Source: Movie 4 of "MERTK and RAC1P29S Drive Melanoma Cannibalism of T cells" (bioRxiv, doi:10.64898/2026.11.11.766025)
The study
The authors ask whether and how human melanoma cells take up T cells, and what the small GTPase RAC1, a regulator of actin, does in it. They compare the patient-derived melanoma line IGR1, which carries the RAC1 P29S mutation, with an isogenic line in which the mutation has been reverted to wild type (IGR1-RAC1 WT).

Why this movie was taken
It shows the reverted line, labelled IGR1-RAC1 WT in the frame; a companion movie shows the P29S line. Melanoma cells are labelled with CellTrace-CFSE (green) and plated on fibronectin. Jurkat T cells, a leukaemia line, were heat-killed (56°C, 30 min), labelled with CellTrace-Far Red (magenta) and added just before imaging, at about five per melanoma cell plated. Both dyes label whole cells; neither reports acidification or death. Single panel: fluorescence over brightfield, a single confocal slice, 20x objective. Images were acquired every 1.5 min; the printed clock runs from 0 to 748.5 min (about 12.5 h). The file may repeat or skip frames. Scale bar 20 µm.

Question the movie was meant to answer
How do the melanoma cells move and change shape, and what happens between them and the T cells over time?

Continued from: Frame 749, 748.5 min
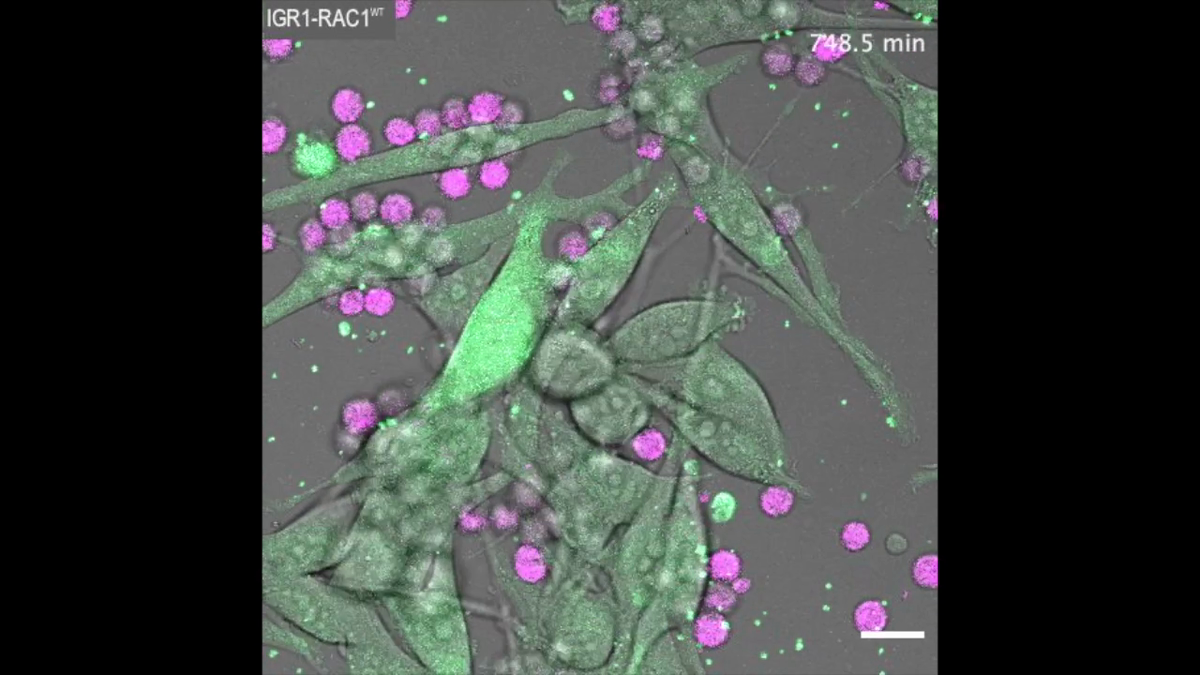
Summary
Melanoma cells with normal RAC1 control alternate between actin-driven protrusion and contraction that strips them off fibronectin. At first they mostly remodelled in place (0–24 min), and ruffles and sheets were local and brief (60–125 min). Long processes failed abruptly, with the cell body recoiling or rounding (87–97.5, 195–201 and 580.5–592.5 min), and some cells later re-spread (by 652.5 min). One rounded cell probably divided (229.5–235.5 min), and its daughters seemed to re-adhere by about 285 min.

Heat-killed T cells settled passively, but melanoma cells then held some and carried them along their processes, by about 15–20 µm after 345 min and 15–25 µm between 474 and 544.5 min. Adhesion coupled to actin flow or actomyosin pulling is the likely mechanism. T cells became concentrated on the branched and upper elongated cells, where pale round bodies persisted to 748.5 min. Many other pale T cells regained Far Red signal outside a cell; one lost and recovered it as it crossed a cell edge (505–548 min), so overlap mimicked uptake.

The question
The movie answers the question largely. It clearly shows elongated melanoma cells that extend, retract, round up and re-spread, as in the 111, 241.5, 474 and 748.5 min frames. It also shows them holding and carrying T cells: contacts are scattered at 0 min, whereas T cells crowd the left-hand processes at 474 and 748.5 min.

It shows no convincing engulfment. No closing cup is resolved, even where a sheet advances across a T cell (408–420 min). In the companion P29S movie, Far Red-bright bodies lying in CFSE voids build up to about 15–18 per sampled frame by the last three hours; here the same count stays at zero or one. The long-retained pale bodies are dim in Far Red and do not exclude CFSE, as expected for T cells above or below the slice. Rare uptake cannot be excluded in one plane, and one field per line is only a qualitative test of RAC1's role.

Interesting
1. Melanoma processes carry dead T cells inward at roughly 0.5–0.8 µm/min while most T cells on open matrix move less than 2 µm in half an hour. Retrograde actin flow may act as a conveyor that needs no T-cell activity. I am fairly sure of the transport, not the mechanism. Carrying without engulfing suggests that binding and pulling do not suffice for uptake. Test: image F-actin flow with and without blebbistatin or Arp2/3 inhibition, and add inert beads.

2. Some T cells carry CFSE-labelled fragments, already at 0 min and during transport. These could be melanoma debris, retraction remnants or membrane taken from the melanoma cell, and might provide adhesion. The association is clear; its origin and function are guesses. Test: use a melanoma membrane marker, and wash debris away before adding T cells.

3. T cells collect unevenly: the branched and upper elongated cells hold many, while several central cells show few. Receptor level, exposed surface or local T-cell density could explain this. I am moderately sure of the unevenness, less so that it is intrinsic. Test: track contacts per cell in z-stacks at uniform T-cell density, then stain surface receptors and exposed phosphatidylserine.

